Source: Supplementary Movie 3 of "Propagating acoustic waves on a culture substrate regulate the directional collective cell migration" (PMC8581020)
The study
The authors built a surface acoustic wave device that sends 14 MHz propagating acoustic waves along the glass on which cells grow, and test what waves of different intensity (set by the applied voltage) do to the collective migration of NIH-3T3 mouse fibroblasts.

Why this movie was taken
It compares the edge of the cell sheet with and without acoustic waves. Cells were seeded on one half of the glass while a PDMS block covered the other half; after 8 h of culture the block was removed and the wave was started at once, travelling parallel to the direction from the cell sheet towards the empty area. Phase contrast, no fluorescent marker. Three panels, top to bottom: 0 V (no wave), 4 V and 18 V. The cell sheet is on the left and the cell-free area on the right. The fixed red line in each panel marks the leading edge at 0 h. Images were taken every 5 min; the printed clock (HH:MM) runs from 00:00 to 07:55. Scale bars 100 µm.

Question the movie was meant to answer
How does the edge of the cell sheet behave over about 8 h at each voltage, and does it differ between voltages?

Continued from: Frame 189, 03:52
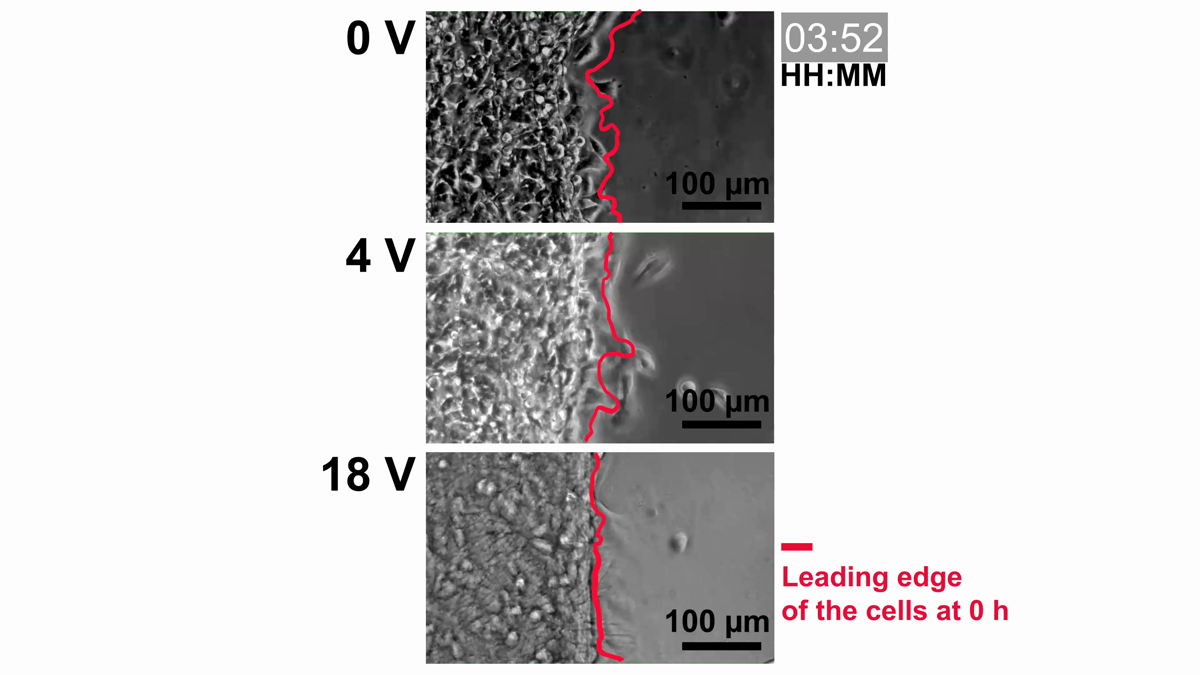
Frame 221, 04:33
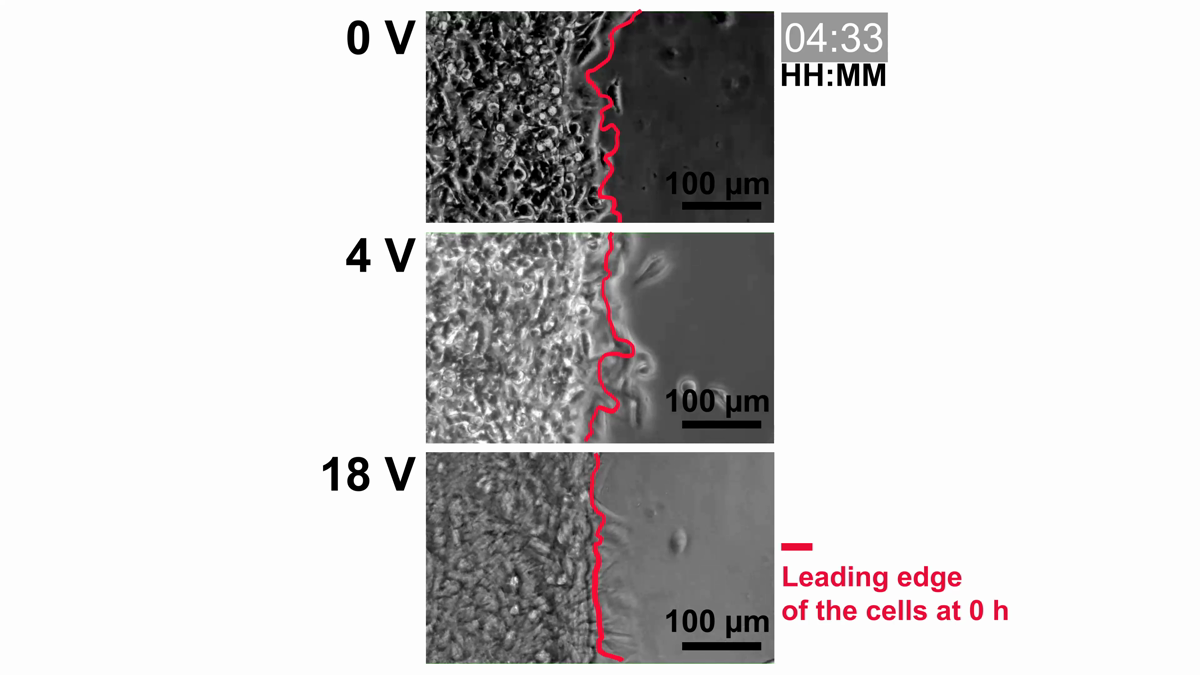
Border fibroblasts at all three voltages are now spreading forward, but lamellipodia and single cells still lead while the crowded sheets lag. At 0 V, the straggler that settled on bare glass before the movie began changes from a broad triangular cell into a slender, upright one just beyond the 0 h line in the upper half. The sheet's thin margin has come close to it, with a fine link between them. The straggler did not come out of the edge, so its position is not a measure of sheet advance. The lower border closes most of its remaining gap to the line, so the unstimulated advance continues.

At 4 V, the thin margin of the main border gains about another 10 µm and now lies roughly 20 µm past the line, coming close to the tail of the isolated pair. The lower outgrowth's cell narrows and shifts outward, while the upper tip cell spreads into a rounded, fan-like shape.

At 18 V, ribbed fans now occupy more of the border, reaching roughly 25-50 µm past the line in the field. More cells have probably joined in protruding, although focus changes contrast here. The dense sheet does not follow and slips back a few micrometres, so adhesion at the front and movement of the bulk are uncoupled. The lone cell stays in place.

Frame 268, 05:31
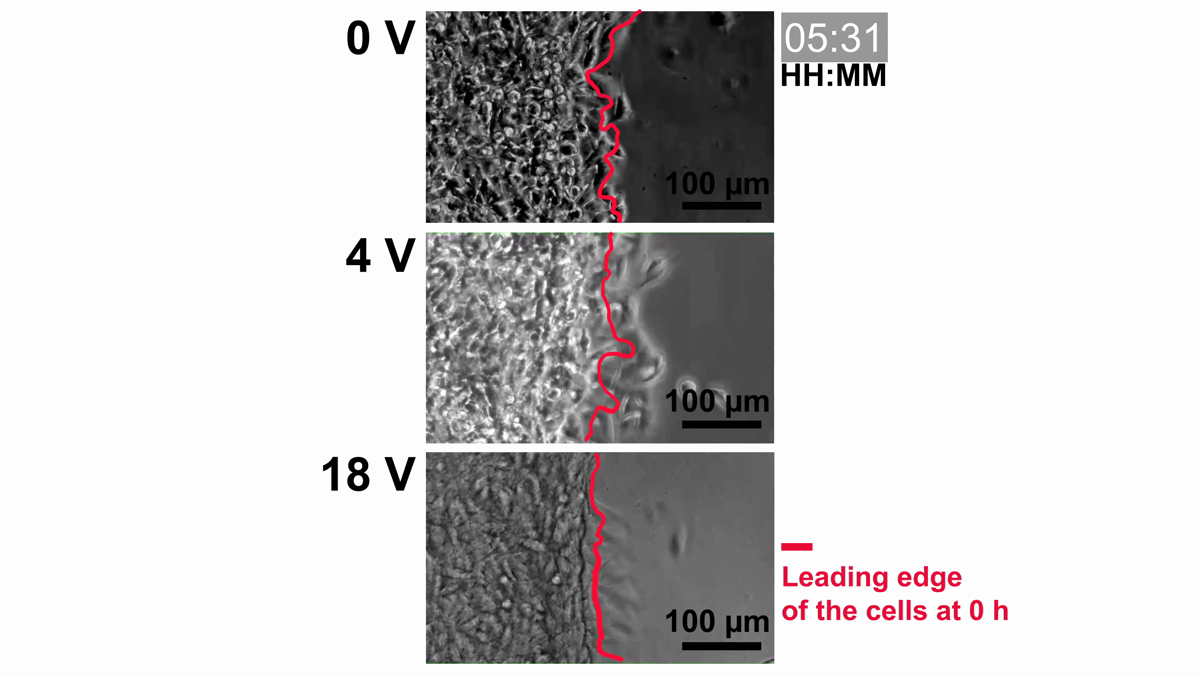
The sheets at 0 V and 4 V are moving from scattered protrusion to advance along much of the border, as cells behind the first leaders bring their bodies onto bare glass. At 0 V, the slender straggler beyond the upper border widens into a triangular cell that now seems continuous with its neighbours, so the sheet has probably caught up with it. Several other points of the border reach or pass the 0 h line by roughly 5-15 µm. The recoil there is therefore largely recovered without any wave.

At 4 V, cell bodies come into view past the line between the outgrowths and beside the lower one, where one narrow cell becomes a small group. The outer margin of the upper main border is now about 40 µm past the line, a gain of roughly 20 µm in an hour, and it touches the tail of the isolated pair. The upper tip cell broadens. These followers probably adhere and pull forward as leaders free up space.

At 18 V, the fans persist with little extra reach, while the dense border slips back about 5 µm behind them, so its straight edge is now clearly separated from the line. Its bulk is probably under tension that its front adhesions do not overcome. The lone cell looks narrower and longer without moving far; it may be polarising, but defocus limits that reading.

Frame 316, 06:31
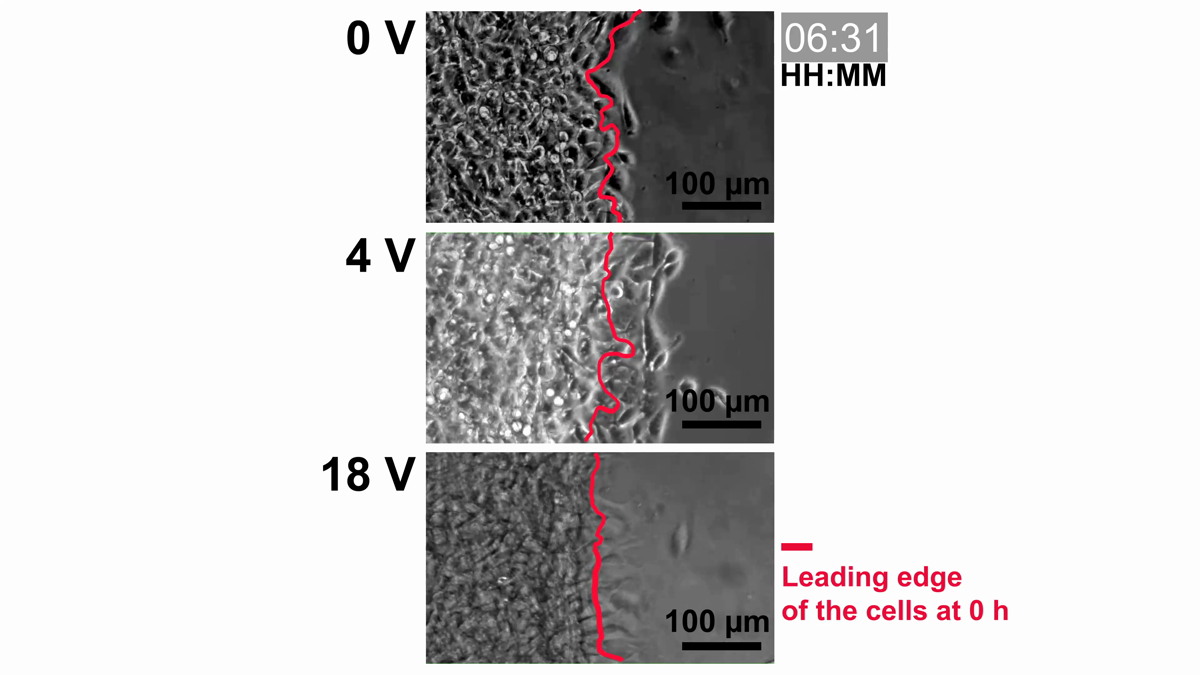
The 4 V fibroblasts have filled the space behind their leaders and now advance as a nearly continuous front. Flattened, angular cells occupy a band roughly 50-100 µm beyond the 0 h line, with elongated cells along its rim. Sharper focus midway reveals much of this band suddenly; its outer edge gains only about 15-25 µm, a normal fibroblast crawling pace. The most advanced upper point is the isolated pair, which the front has now joined. The pair had stayed put for hours and begins to move outward once the sheet has reached it. In other fibroblasts, contact can shift protrusion to the free side (PMC4761371), which may be what sets these cells moving.

At 0 V, the triangular straggler stretches along the edge and joins a smooth, curved rim, perhaps under shared tension. The front gains perhaps 10 µm and passes the line in more places.

At 18 V, the fans persist with little further reach and the dense border slips back about another 5 µm, leaving stretched strands between the two.

The 4 V front now clearly leads beyond what its smaller recoil explains, but its outgrowths and isolated pair still limit causal inference. Some of its bright round cells may be mitotic or piled up; none is seen to divide.

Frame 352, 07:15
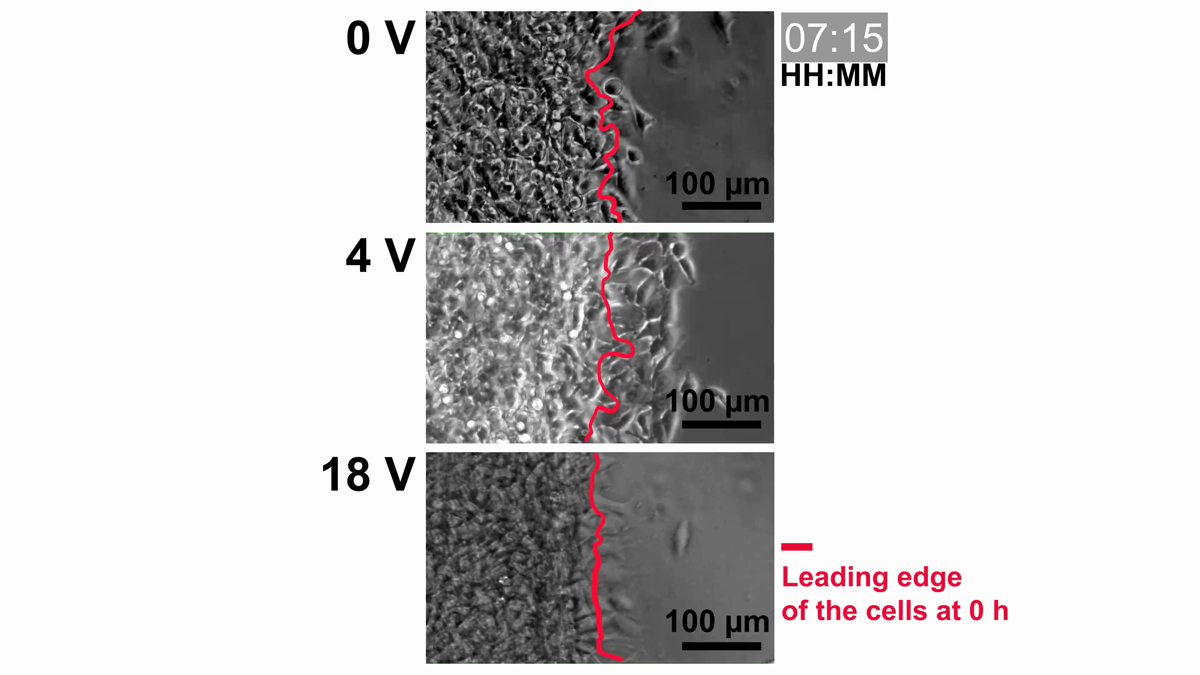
The 4 V front is evening out as fibroblasts in its lagging middle catch up with the leaders. The middle rim gains roughly 20 µm and absorbs the narrow cells that lay outside it, while followers behind spread into broad, angular shapes. Leaders probably open space and followers fill it through their own lamellipodia and adhesions, so the sheet stays nearly continuous. At the upper tip, the former isolated pair turns into a rounded and a pointed, outward-facing cell, suggesting renewed polarisation. The lower front has come close to a second group of stragglers, but contact is unclear.

At 0 V, the smooth rim breaks into individual leaders. The straggler stretched along the edge shortens into a pointed cell about 15-20 µm farther out, probably after its trailing attachment let go. Behind it a flat cell rounds up within about 5 minutes at 06:53 and stays large and round, which fits entry into mitosis better than slow retraction. Shared tension along this rim was therefore at most temporary.

At 18 V, the fans and the spindle-shaped lone cell barely move, but the dense border behind them slips back about another 5 µm. The bulk is drawing away from its own protruding edge, so protrusion still does not become advance.

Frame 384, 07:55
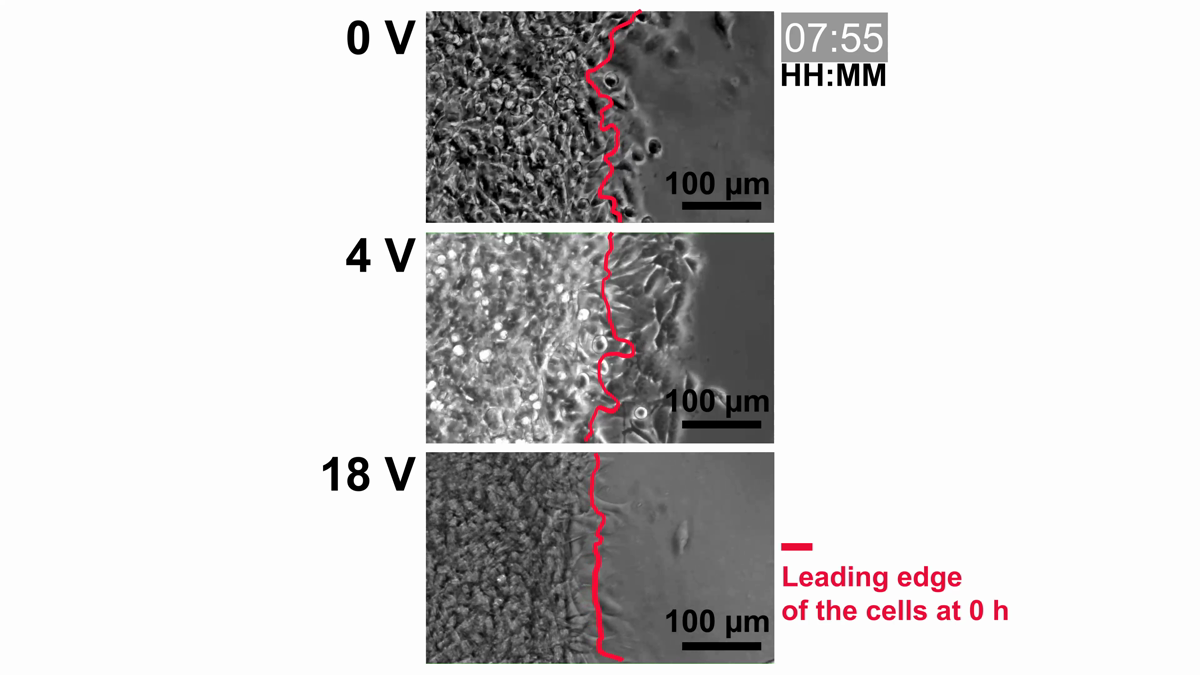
A border fibroblast at 0 V divides while the 4 V sheet consolidates the ground it gained and the 18 V sheet pulls back. At 0 V, the large round cell behind the leader splits at about 07:36 into two round daughters in contact, and one of them flattens within about 20 minutes. The pointed leader, the original straggler, contracts into a dark round cell with a bright rim. Its adhesions have probably been dismantled, for mitosis or by retraction; it is not seen to divide. The 0 V front gains little.

At 4 V, the outer rim gains at most about 10-20 µm, but followers in the upper band elongate toward open space, probably still pulling forward. One cell in the lower band rounds up, compatible with mitosis. More bright round cells appear in the sheet, though focus may contribute.

At 18 V, the dense border slips back by almost 10 µm, its largest step for hours, and now lies roughly 30-35 µm behind the line, while thin stretched strands bridge to the protrusions that remain ahead of it. Tension in the sheet, or failing adhesion beneath it, probably causes this. After 8 h, the 4 V front lies roughly 75-105 µm past its line, against mostly 20-45 µm at 0 V and only thin extensions at 18 V. This suggests an intensity-dependent response, perhaps with an optimum, but replicates are needed.

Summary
NIH-3T3 fibroblasts move into free space by extending actin-driven lamellipodia, gripping the glass through integrins and pulling their bodies forward with myosin. These molecules are known from other work and are not visible here. All three sheets first retreated (00:05-00:20), probably by contractile recoil when the block was removed. The 0 V border slid on until about 01:45, to 35-55 µm behind its line. Border cells then flattened and polarised. Thin lamellipodia crossed the line at 18 V by 02:35, the thin margin at 4 V crossed from about 03:00, and the 0 V border turned to advance by 03:52. At 4 V, followers filled in behind leaders from 05:31 and formed a nearly continuous front by 06:31. By 07:55 that front lay roughly 75-105 µm past its line, against mostly 20-45 µm at 0 V. At 18 V, thin extensions reached about 40-50 µm past the line by 05:31, while the dense sheet behind them drew back, slowly from about 04:00 and fastest at the end, to roughly 30-35 µm behind the line. Two border cells at 0 V were seen to divide (02:54 and 07:36), so advance went on beside cell cycling.

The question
The movie answers this partly. Edge behaviour clearly differs: after a shared retreat, the 4 V sheet advances farthest, 0 V recovers and advances modestly, and 18 V extends protrusions while its bulk retreats. This fits stimulation at moderate intensity and loss of the benefit at high intensity. Counted from its most retracted position, the 0 V border travelled some 65-75 µm, so the gap to 4 V is smaller than the distances from the line suggest. The fixed line also misleads at 18 V, where marks on the glass moved about 15 µm in the direction of advance over the first 100 minutes; the early steadiness of that border was partly this shift, and true protrusion was shorter. One field per voltage, different starting borders and shifting focus prevent a causal conclusion. Stragglers ahead of the 4 V and 0 V sheets became part of their fronts, so reach overstates sheet advance locally.

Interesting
1. All sheets recoil within 5 minutes, even without waves. The cells were probably under contractile tension with weak young adhesions. I am confident of the retreat, less of its cause. Blebbistatin, traction force microscopy or longer culture before block removal would test it.

2. At 18 V, lamellipodia hold the glass for hours while the dense sheet pulls back about 30 µm at its border between 03:03 and 07:55, more than deeper in the sheet, with the lone cell and the glass marks still. Another movie of the study at 18 V shows where this may lead: from about 07:00 the sheet peels off behind a front still attached at 07:09, and by 07:19 it has folded over that front. Loss of adhesion, excess contraction or both could explain this. Other surface-wave work saw cells detach when the streaming was too strong (reviewed in PMC9139135). My confidence is high for the retreat and low for the cause. Paxillin and myosin imaging, with matched borders and the wave switched off midway, could separate these, while temperature measurement would test heating.

3. Stragglers settle on bare glass, stay put for hours and start outward about when the sheet reaches them: a pair at 4 V after about 05:20 and a single cell at 0 V after about 04:30. Contact may redirect protrusion to their free side, as in contact inhibition of locomotion in other cells (PMC4761371). They then sit at the tip of the front, so they can be mistaken for leaders. Confidence is high for their identity and low to moderate for the cause. Nuclear tracking and removing stragglers beforehand would test this.

